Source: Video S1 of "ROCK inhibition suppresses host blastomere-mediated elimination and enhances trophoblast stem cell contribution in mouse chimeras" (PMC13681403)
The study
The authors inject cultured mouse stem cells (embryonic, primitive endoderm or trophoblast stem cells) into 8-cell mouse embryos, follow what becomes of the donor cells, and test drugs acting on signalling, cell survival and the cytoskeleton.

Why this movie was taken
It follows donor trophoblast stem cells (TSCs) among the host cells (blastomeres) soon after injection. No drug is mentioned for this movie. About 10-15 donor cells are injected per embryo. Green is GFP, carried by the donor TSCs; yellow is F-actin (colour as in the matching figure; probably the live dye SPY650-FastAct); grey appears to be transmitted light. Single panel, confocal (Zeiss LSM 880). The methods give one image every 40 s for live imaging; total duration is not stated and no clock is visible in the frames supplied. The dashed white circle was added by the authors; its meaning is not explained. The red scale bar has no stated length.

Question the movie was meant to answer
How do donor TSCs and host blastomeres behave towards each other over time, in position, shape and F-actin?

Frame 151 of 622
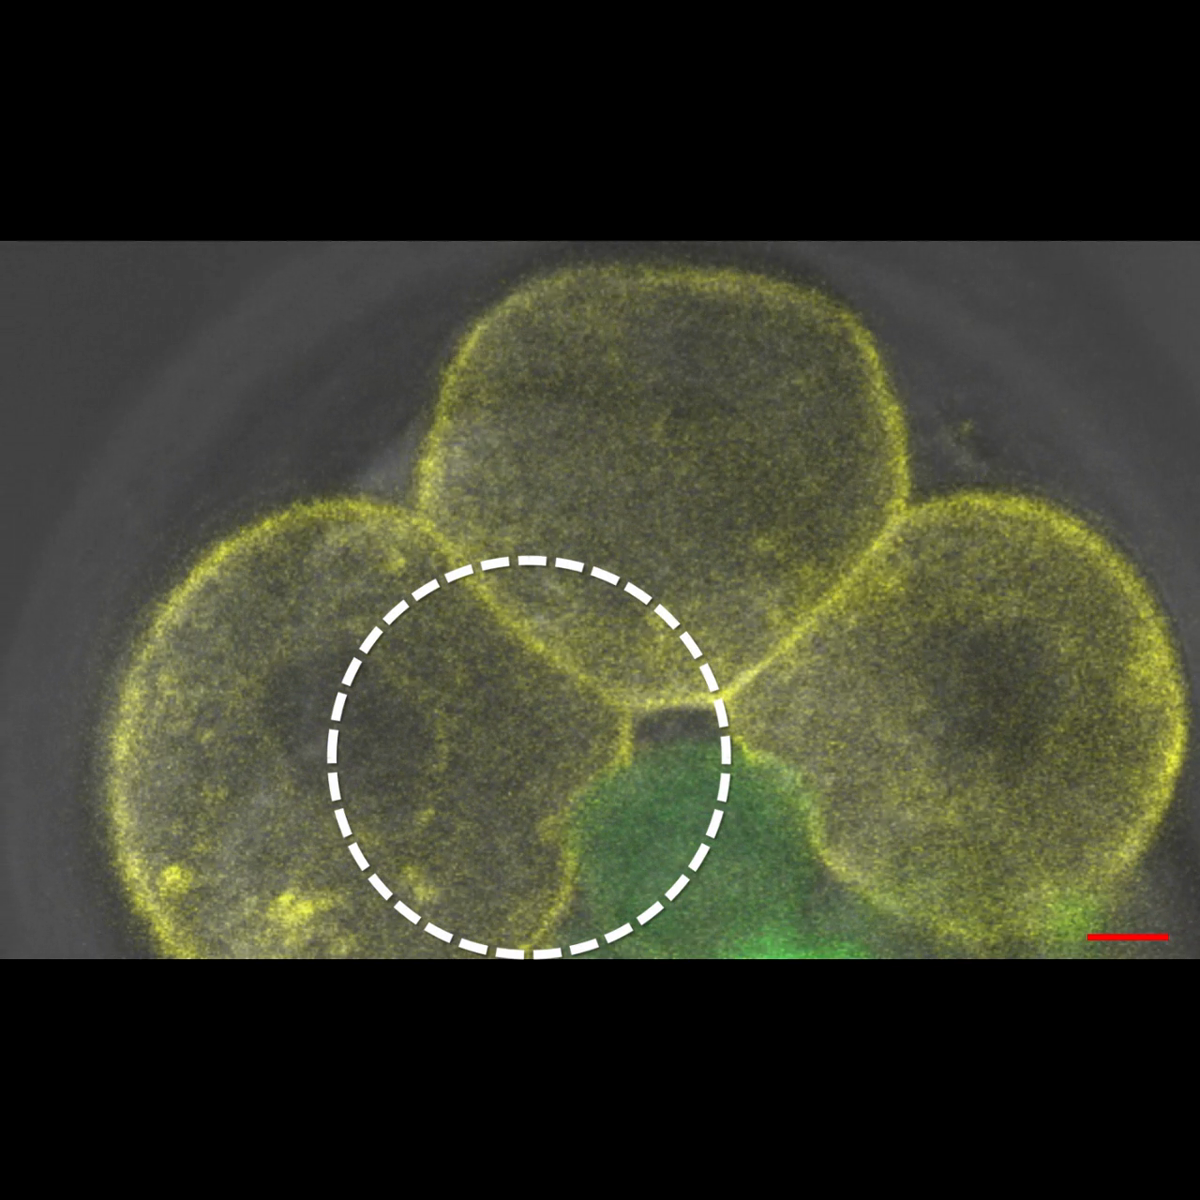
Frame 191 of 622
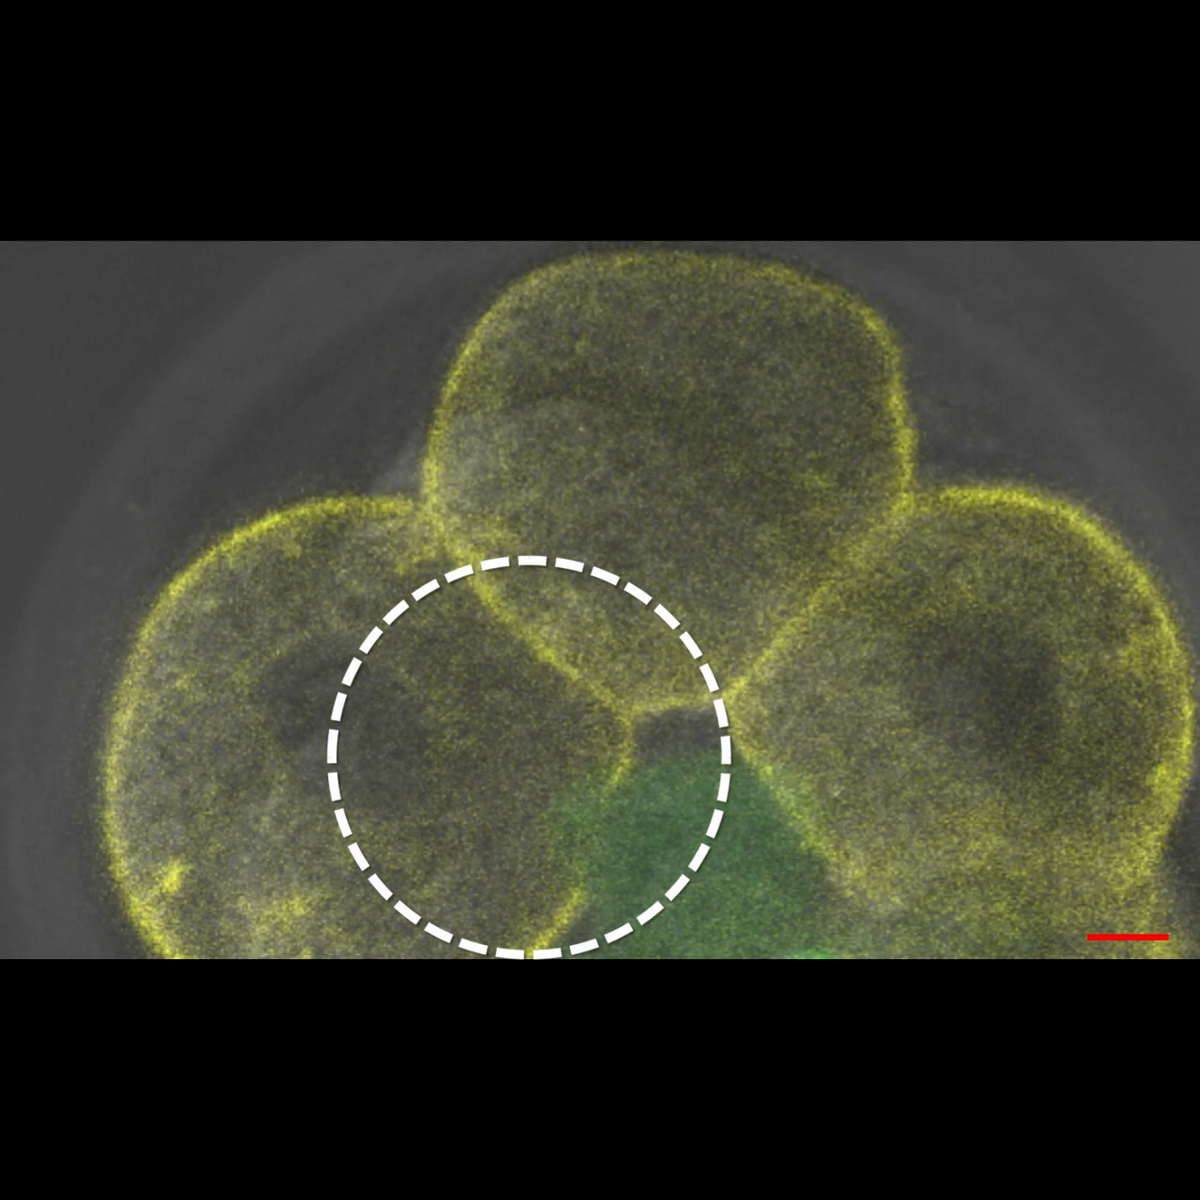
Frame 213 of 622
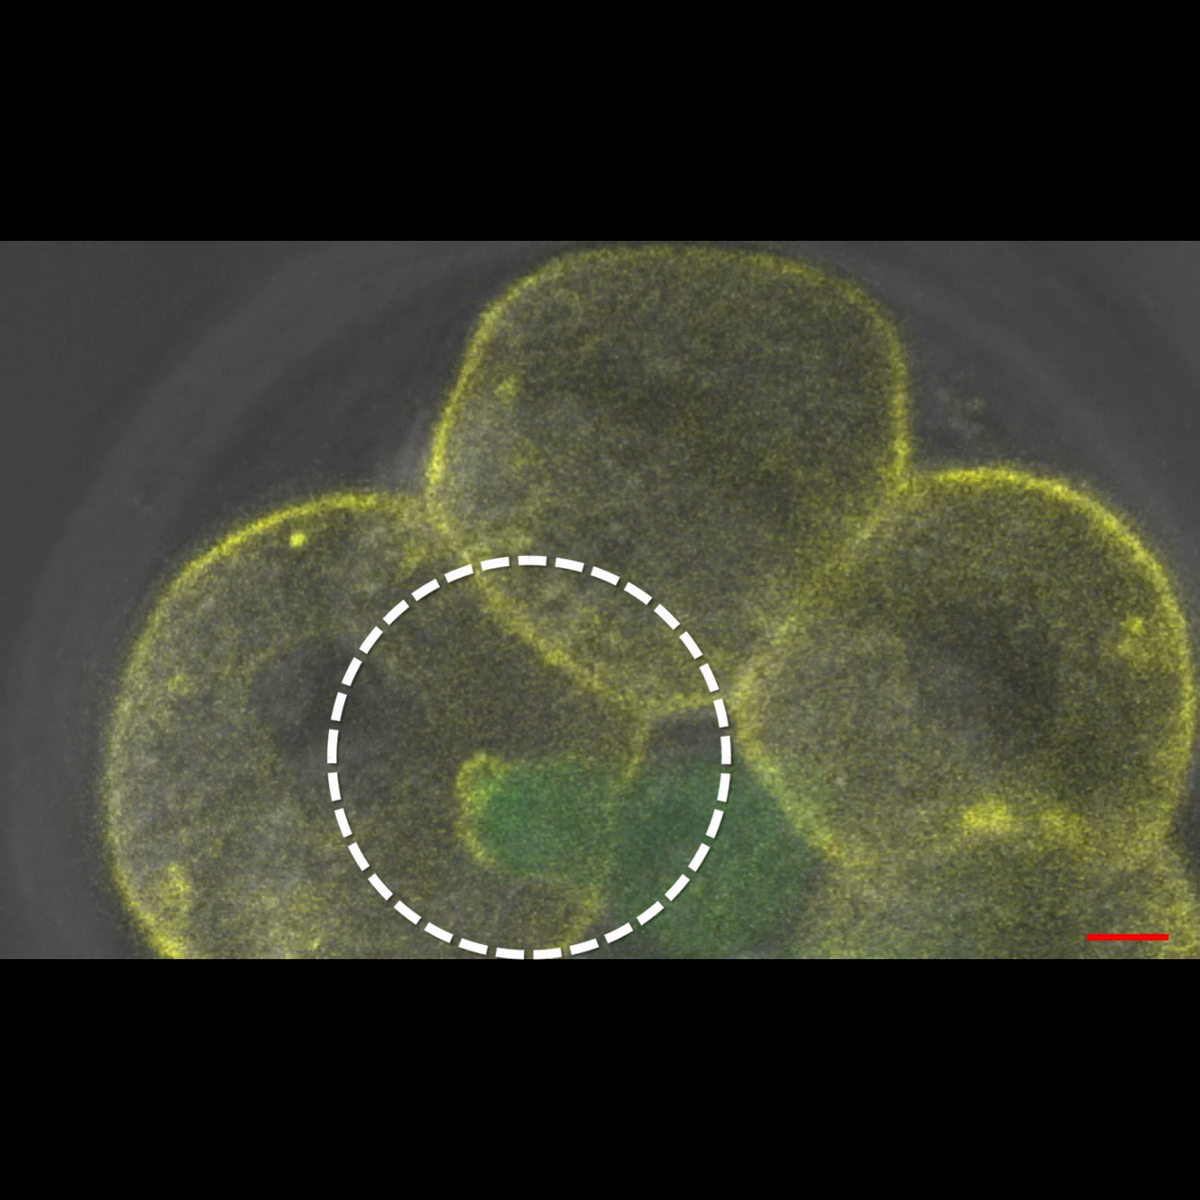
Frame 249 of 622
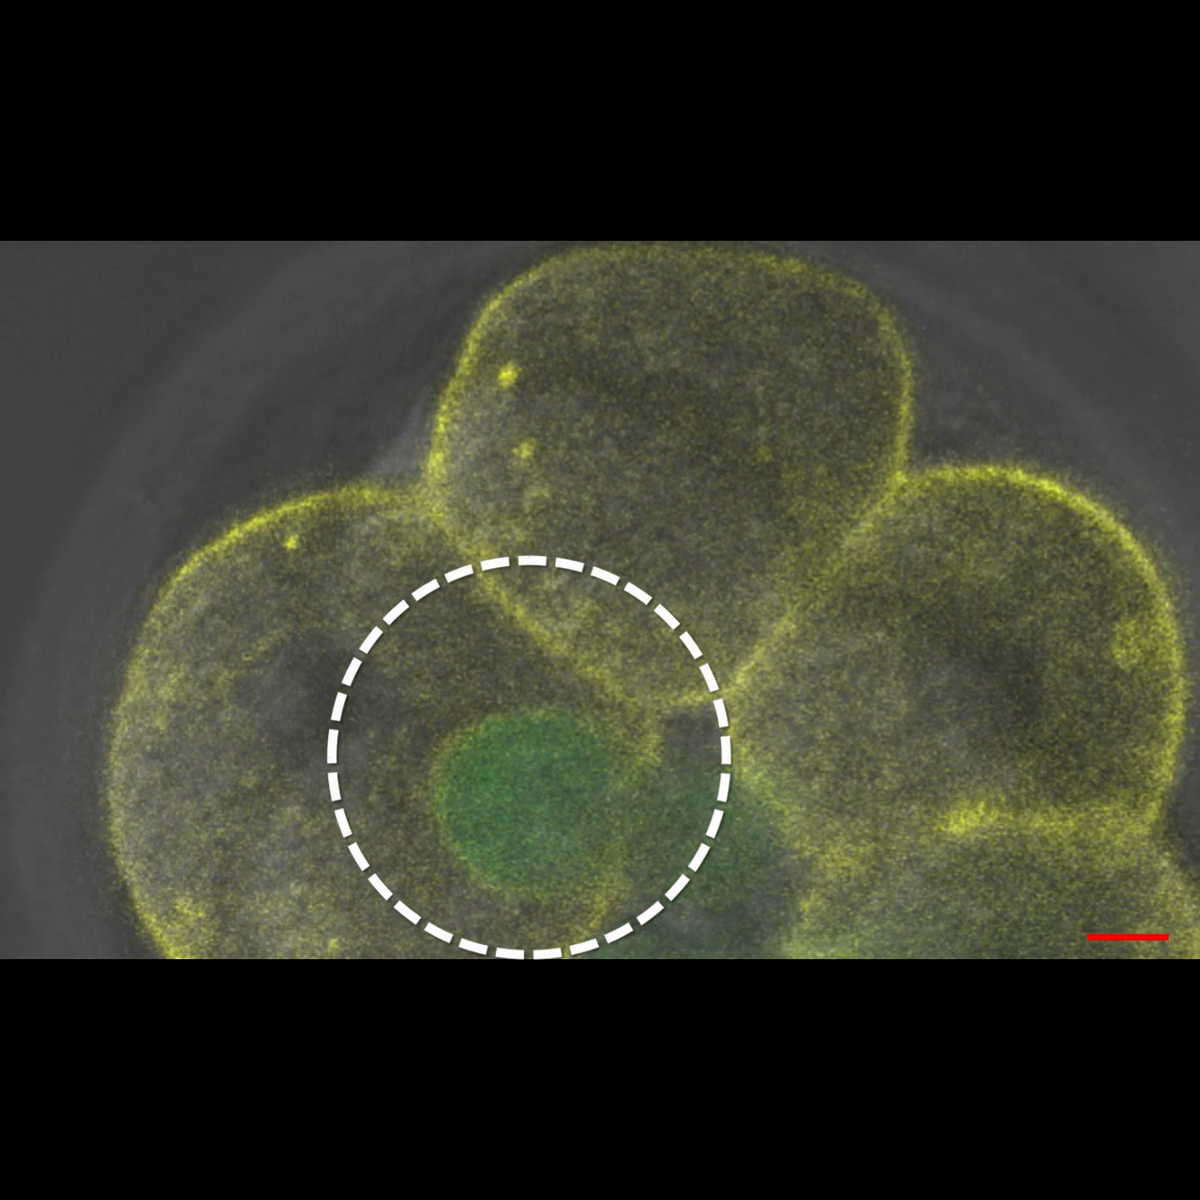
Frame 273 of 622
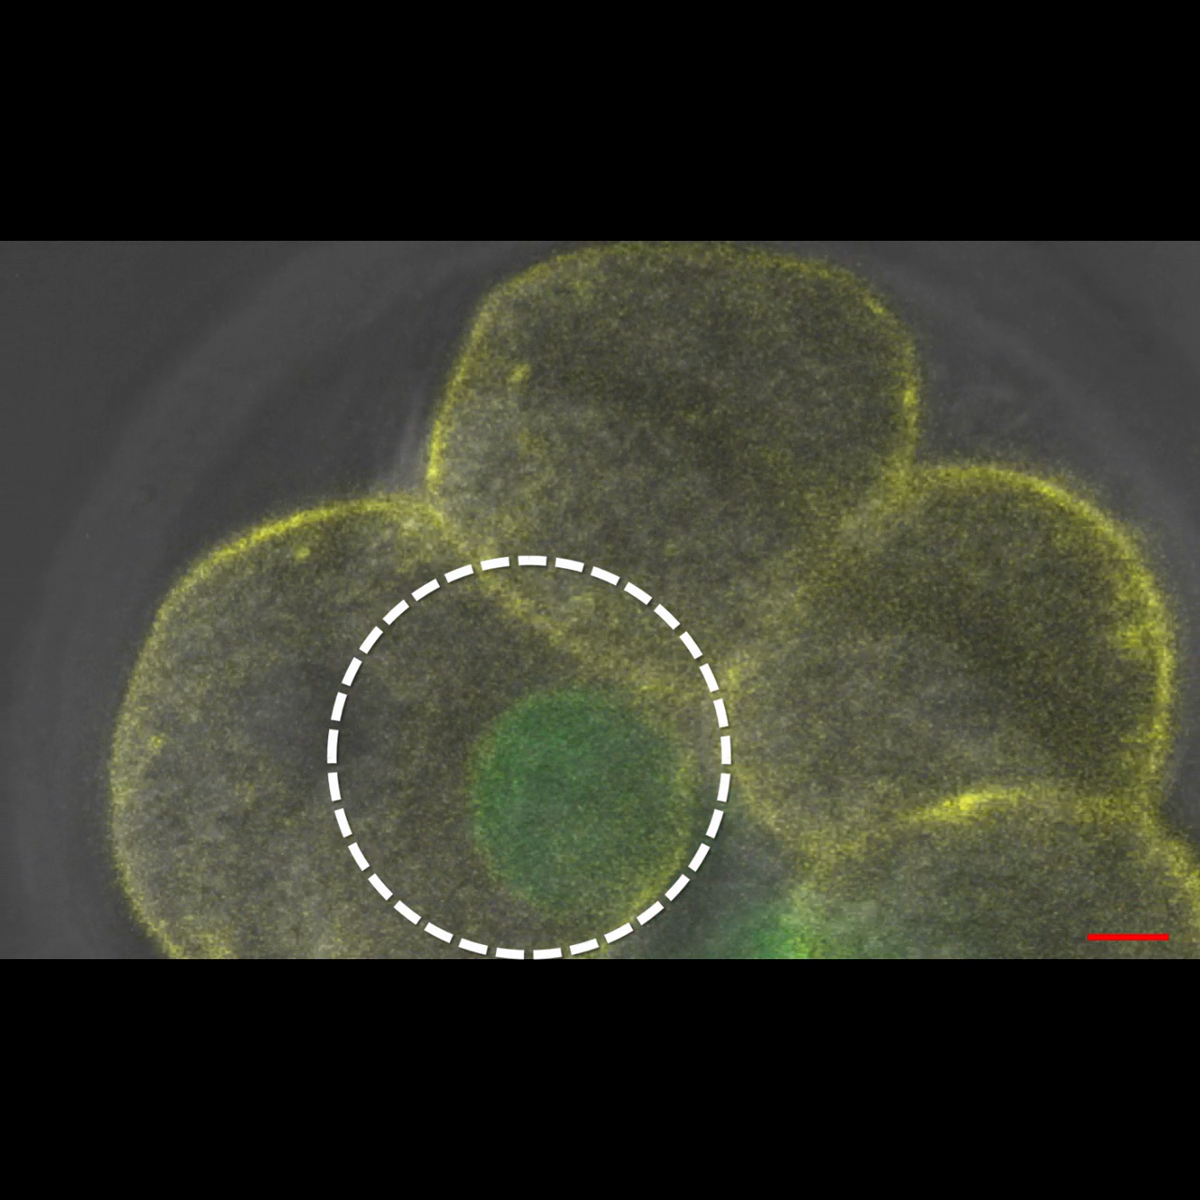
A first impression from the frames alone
The lobe enters first and gains an F-actin cap at its leading tip only afterwards. Seen: the first angular lobe (192-209) has no clear F-actin edge. At 213-226 a bright, knob-like F-actin crescent caps the tip, and by 244-261 only a thin rim remains around the rounded body. Established: entotic cells elsewhere carry actin at the rear (PMC4091095), while macrophage cups clear actin from the base as they advance (PMC4634337). Inference: front actin fits a host phagocytic cup. The order also fits a donor bleb, which expands with little cortex and then rebuilds it, so the lobe could be a bleb that pierces or indents the host. These readings assign the driving force to different cells.

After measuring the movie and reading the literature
Actin cap order may be a focus sweep
In one mouse embryo, a donor stem-cell lobe inside a host cell shows a bright actin tip in one image and not in the image before, but the focal plane seems to have been moving, so this movie cannot show that the actin arrived after the lobe.

The order of lobe and actin cannot be established here: it needs a z-stack at each time and separate donor and host actin labels, and this movie has neither. What follows concerns 1 lobe, in 1 of 3 movies.

A trophoblast stem cell entering a blastomere could be drawn in by a host actin cup, or could push in by a bleb that gains a cortex only after expanding. The first reader saw the lobe first and the actin cap second.

The structures are real. A faint green lobe lies beyond the host border at 193-211, an actin knob caps it at 213-231, and a thin rim surrounds a round body at 233-271. Tip actin is 29.3, then 75.9, then 42.0, over host cytoplasm near 18-19. Each picture is held for 20 frames, so the sequence is one image without a cap and one image with it.

The focal plane does not appear to be still. The 3 host cells measured have outlines that fit spheres cut at changing depth, and the right cell grows until about frame 236 and then shrinks. Between 211 and 231 the lobe brightens in GFP (21.9 to 31.8) while the outer donor dims (23.0 to 20.1). A marginal section followed by one through an actin-rich end would give these pictures without any delay.

Several measurements go the other way. Lobe area rises abruptly and then holds (3056, 11573, 23755, 23950 px). The inner body keeps its area for many images. The host cell's own outer edge hardly moves after frame 271. GFP edges are no blurrier at 211 than at 231. The host cortex is weak where the lobe crosses. Real entry probably occurs as well, and I hold the focus reading at only about 50%.

Driving force is untested. One dye marks both cells; the dark donor interior slightly favours a host-side cap (inference). Entotic MCF10A cells show early blebs and rear actin, and in other entosis the outer cell makes a crater. A late tip cap matches neither.

The paper prints the event, including bulge, cap and rim, in Fig. S2A and calls the process invagination with a phagocytic cup, without discussing order. Its time stamps do not fit uniform sampling of the movie, and Fig. 2G also changes plane. Videos S2 and S3 resolve no comparable lobe, and S3 runs backwards by its clock.

Verdict: cap seen, delay unproven, focus the simplest single explanation but not demonstrated.

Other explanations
1. Host phagocytic or invagination cup built at the front after entry (about 25%). For: host cytoplasm and cortex carry strong actin signal, donor interior is dark; abrupt growth and weak host cortex fit real entry. Against: a cup is expected during entry, and the cap lasts one image.
2. Donor bleb that expands with little cortex and rebuilds it (about 12%). For: order, rounding, and a bleb cycle of about 2 min in entotic MCF10A cells (PMC4091095), similar to three 40-s images. Against: the lobe becomes a large sphere and does not retract; donor actin is barely visible.
3. Two donor cells, one inside and one outside, cut in turn by the moving plane (about 10%; a form of the focus reading, counted apart). For: unequal GFP in one image (31.8 against 20.1). Against: GFP is continuous between them and the host border is weak at 231.
4. Noise, compression or scaling (under 3%): the crescent holds for a full 20-frame image at about 4 times local cytoplasm.

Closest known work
Nearest, opened in passages: PMC4091095: entosis in MCF10A with two-colour LifeAct; the invading cell blebs early, then an actin cup forms at its REAR, needing ROCK and mDia1. Same: cell-in-cell entry, actin later than blebs. Differs: actin at the rear and its owner known.
Source paper PMC13681403 (opened): same event in Fig. S2A and a cup claim; does not state the order.
PMC5624876 (opened in passages): outer-cell actin makes a crater and flattened protrusion in A431/MCF7 entosis; no late tip cap in the passages read.
Abstracts only: PMC8085119 (blastocyst cells engulf apoptotic neighbours), PMC8585483 (actin protrusions in macrophage cups), PMC4632591, PMC3989058, PMC7817837 (bleb expansion, cortex rebuilding). PMC4634337, cited by the first reader, was not opened.
Left as new: only the unproven suggestion of a late, tip-first cap in one blastomere.

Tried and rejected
GFP edge width as a focus test: did not discriminate, and gives no support to the focus reading. Random-window null for edge actin: invalid. First line profiles missed the lobe; repeated. First radius fit of the top cell included points clipped by the image border; replaced. Constant-step z-stack of a static embryo for the whole file: rejected, as host outlines change little late and image-to-image actin correlation rises from about 0.35-0.40 to about 0.6. Display scaling or bleaching as the cause of the cap: rejected. Side finding: Video S3's clock counts down from about 2 h 08 min to zero and its actin brightens (6.0 to 13.7), while S2 fades (11.9 to 8.5), so S3 appears reversed and is not a forward-time control.

